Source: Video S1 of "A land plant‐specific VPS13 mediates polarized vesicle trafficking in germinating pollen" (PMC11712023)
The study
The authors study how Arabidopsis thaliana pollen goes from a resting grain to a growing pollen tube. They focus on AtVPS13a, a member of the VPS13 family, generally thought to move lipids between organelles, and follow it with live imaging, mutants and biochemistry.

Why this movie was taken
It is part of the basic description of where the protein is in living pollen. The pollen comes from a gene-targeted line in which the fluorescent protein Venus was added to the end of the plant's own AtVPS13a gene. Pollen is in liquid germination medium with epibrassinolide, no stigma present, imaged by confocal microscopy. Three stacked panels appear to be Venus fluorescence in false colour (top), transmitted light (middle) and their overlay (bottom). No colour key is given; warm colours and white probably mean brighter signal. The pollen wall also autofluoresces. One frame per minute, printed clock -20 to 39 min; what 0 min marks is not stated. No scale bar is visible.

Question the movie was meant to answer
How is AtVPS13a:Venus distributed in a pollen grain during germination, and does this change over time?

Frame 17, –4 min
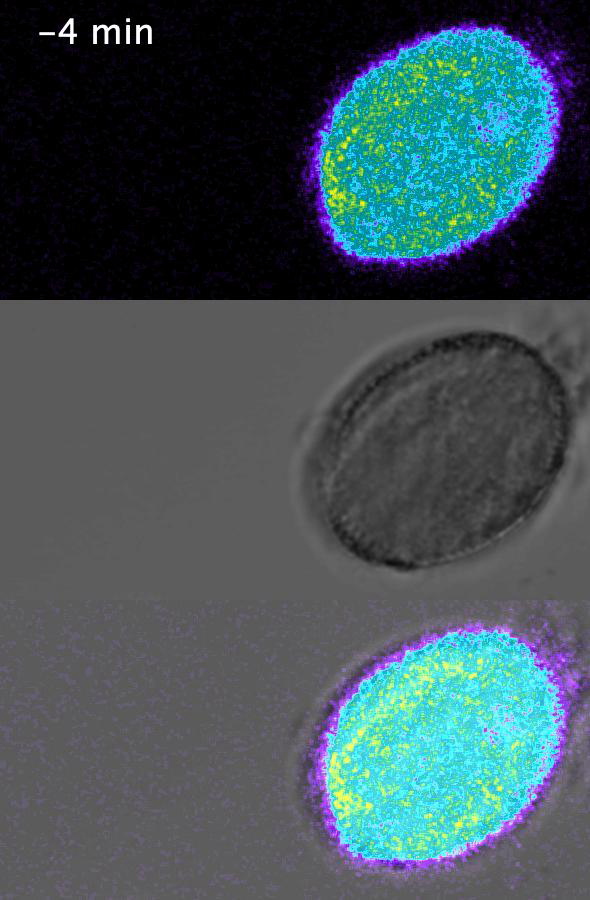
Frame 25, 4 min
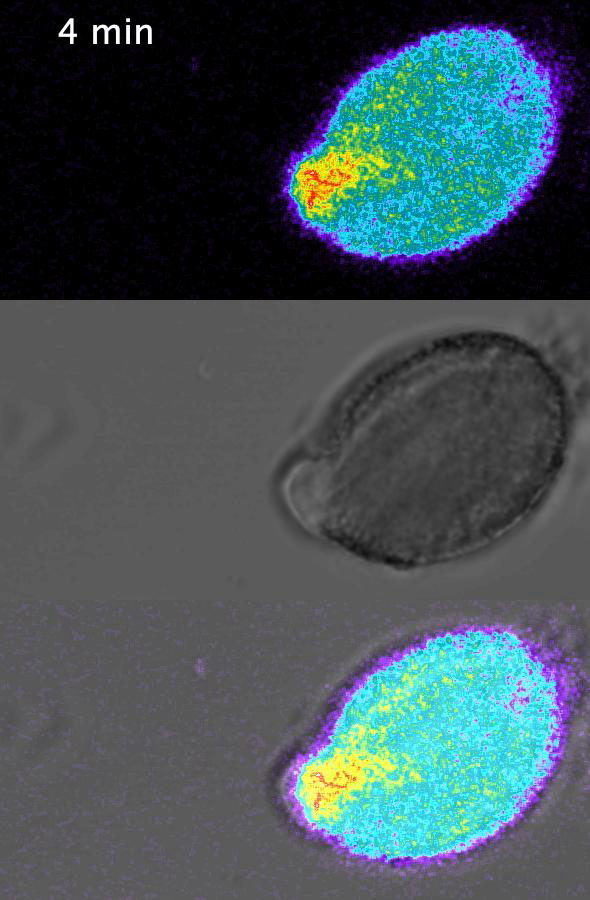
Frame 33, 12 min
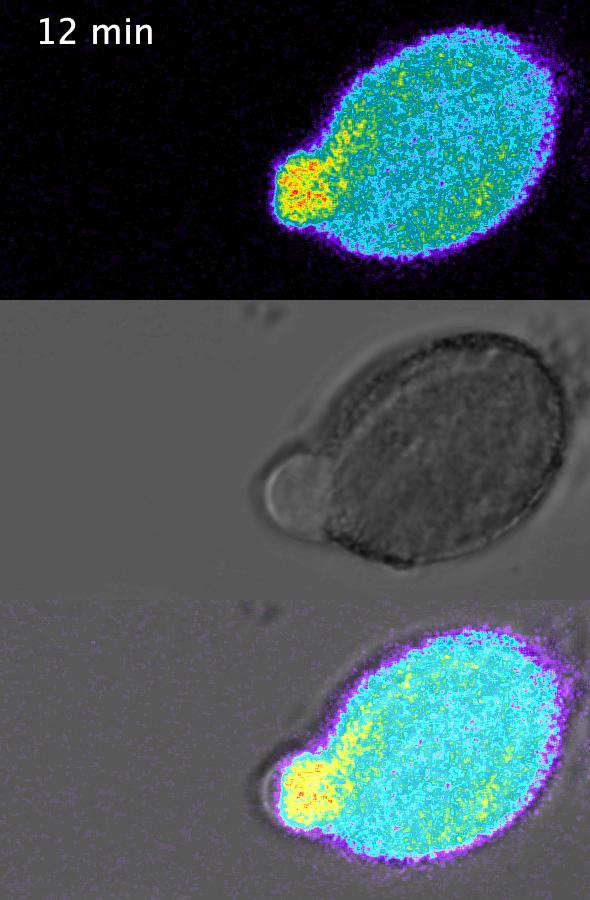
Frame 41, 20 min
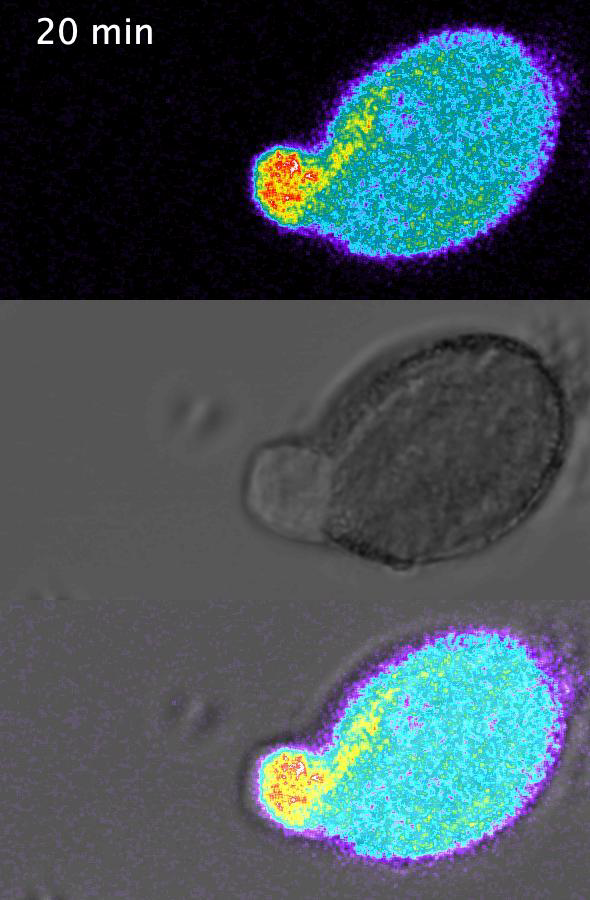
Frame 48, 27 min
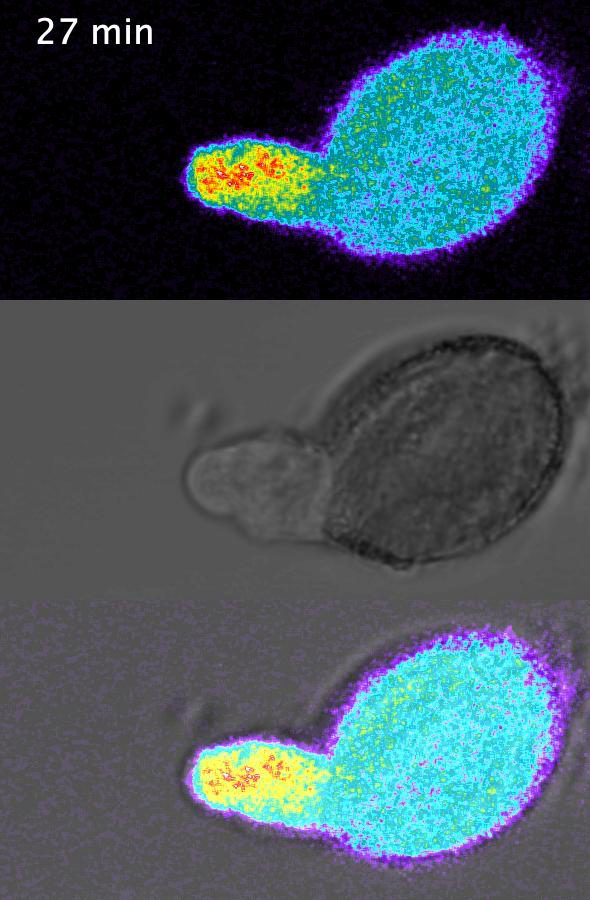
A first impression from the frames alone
The same flank is used repeatedly as a corridor between grain and germination site. Frames: AtVPS13a-enriched bands appear on the same flank as the crescent disperses (-10 to -7 min), during bulging (3-5 min), at 12-13 min, and as a streak at 19-25 min, with weak remnants near 28-31 min. The grain side of the neck on the opposite flank stays comparatively weak throughout. Inference: the grain may hold a persistent one-sided actin or ER track, in place before germination. A thinner wall along an aperture furrow on that side could also make signal there look stronger; a pale arc runs beside this flank in transmitted light.

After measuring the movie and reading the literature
Protein pulses brighten one pollen-grain flank
In the one grain filmed, the same side brightened with AtVPS13a four times around tube emergence, but the lane was not always filled, the opposite side brightened once, and neither the cause nor the direction of movement was tested.

The missing tests come first. No actin, ER or free fluorescent protein was imaged with AtVPS13a in comparable grains, there is one focal plane per minute, and the streak was seen in one grain only. A track, its cause and its direction are therefore untested.

What is seen is real but narrower than the first reader wrote. In a ring just under the grain edge, the upper flank beside the neck exceeds the equally close lower side, and the sector mirrored about the long axis, in 4 of 4 named windows: -10 to -7, 4-6, 12-13 and 20-25 min. An unguided search found five events. Four lie on this side, two of them including the crescent or bulge itself, and one lies on the opposite flank at 7 min. The upper flank beats its mirror in 48 of 60 frames. It does not at most of 14-19 min, so the lane is not always filled. Both flanks are bright before -10 min.

Near-neck flank signal rises together with bulge brightness (r = 0.60, about three pulses), so the bands seem to belong to pulses at the site. Whether material runs outward is unclear. The band's centre moves away from the neck in two of three tracked enrichments and towards it in the third; neighbouring sectors give conflicting lags; and the far end of the grain follows the pre-germination crescent as well as the distal flank does.

The side may be partly ordinary geometry. The tube emerges about 20° off the pole, towards this flank. A pale arc lies along it, and a small brightness bias remains between pulses. In the Video S4 grain, R-GECO1 shows the same lopsided rim as Venus (120 and 109 of 120 frames), and lopsided rims persist in S3 grains. Fixed optics alone would not pulse. No other movie shows an equivalent streak (0 of 4), though none is a fair test.

Fig. 4d prints this grain with the streak at 12, 21 and 24 min, without comment in the text read. Nearest known work is PMC4404733: pulsed vesicle accumulation at the future site, and later actin cables from grain to tube. Actin that rotates and then forms a collar (PMC11211427) argues against a fixed track before germination. What remains new is the repeated use of one flank in one grain.

Verdict: a real, intermittent, single-grain feature and a modest extension of known pulsing.

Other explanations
1. Persistent one-sided F-actin or ER track (about 15%). For: 4 enrichments on one flank in 1 grain; published Lifeact cables run from grain into tube; LatB disrupts tip AtVPS13a in tubes. Against: U1 at or below mirror in 12 of 60 frames, including most of 14-19 min; opposite-flank pulse at 7-9 min; published pre-germination actin rotates at the grain edge and then forms a collar. Test not possible: no actin or ER marker in these grains.
2. Wall or aperture optics as sole cause (about 15%). For: a pale arc along this flank in the frames viewed, before and after emergence; standing bias about 0.03; in the S4 grain the left rim exceeds the right in R-GECO1 in 120 of 120 frames and in Venus in 109 of 120, asymmetry correlation 0.71; S3 Venus rim profiles persist between halves of the movie in 5 grains (r 0.46-0.96). R-GECO1 is not a clean control (static wall spots, Ca2+ sensing). Against: fixed optics alone cannot make 1-6 min pulses.
3. General streaming or displacement around a nucleus or vacuole, shared by any cytosolic protein (about 15%). For: a dark body at about 180° at 17-19 min, just before the strongest streak; Venus and RabA4B rim profiles agree in 3 of 4 S3 grains (r 0.60-0.86; -0.03 in the fourth), although RabA4B marks vesicles and is not a cytosolic control. Against: no such body was resolved near the neck in earlier pulses, but tracking was poor then. Free fluorescent protein test not available.

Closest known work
Nearest, opened: PMC4404733. Arabidopsis ARO1-GFP vesicle accumulations peak near the future site before germination (at least one peak in 25 of 30 grains), dissipate and return, then fill the bulge; after germination F-actin cables run from grain into tube. Same: pulsed polar accumulation. Left as new: repeated bands on one flank, in 1 grain. Source PMC11712023 (opened): same grain, pulses at the site, no flank band in the text. PMC11211427 (passages opened): actin rotates at the grain edge, then forms a collar; the vegetative nucleus moves away from the site. Search hits only, not opened: PMC6258422, PMC7859277, PMC10346980, PMC5225640.

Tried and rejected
Constant filling of the lane: rejected (U1 below mirror at 14-19 min). 'Opposite flank weak throughout': rejected (7-9 min). Noise: rejected (bands 0.10-0.18 against 0.005-0.010). Optics as sole cause: disfavoured, not excluded as a contributor. Outward drainage along the flank: tried and not established; 2 of 3 tracked enrichments move outward, one moves towards the neck, and the lag maps conflict between neighbouring sectors. A shift null for the lagged maximum was computed in a check but not printed, so no significance is claimed for it. Dark-body tracking failed in most frames. Checks were script failures; the mCherry mask failed for one S3 grain.

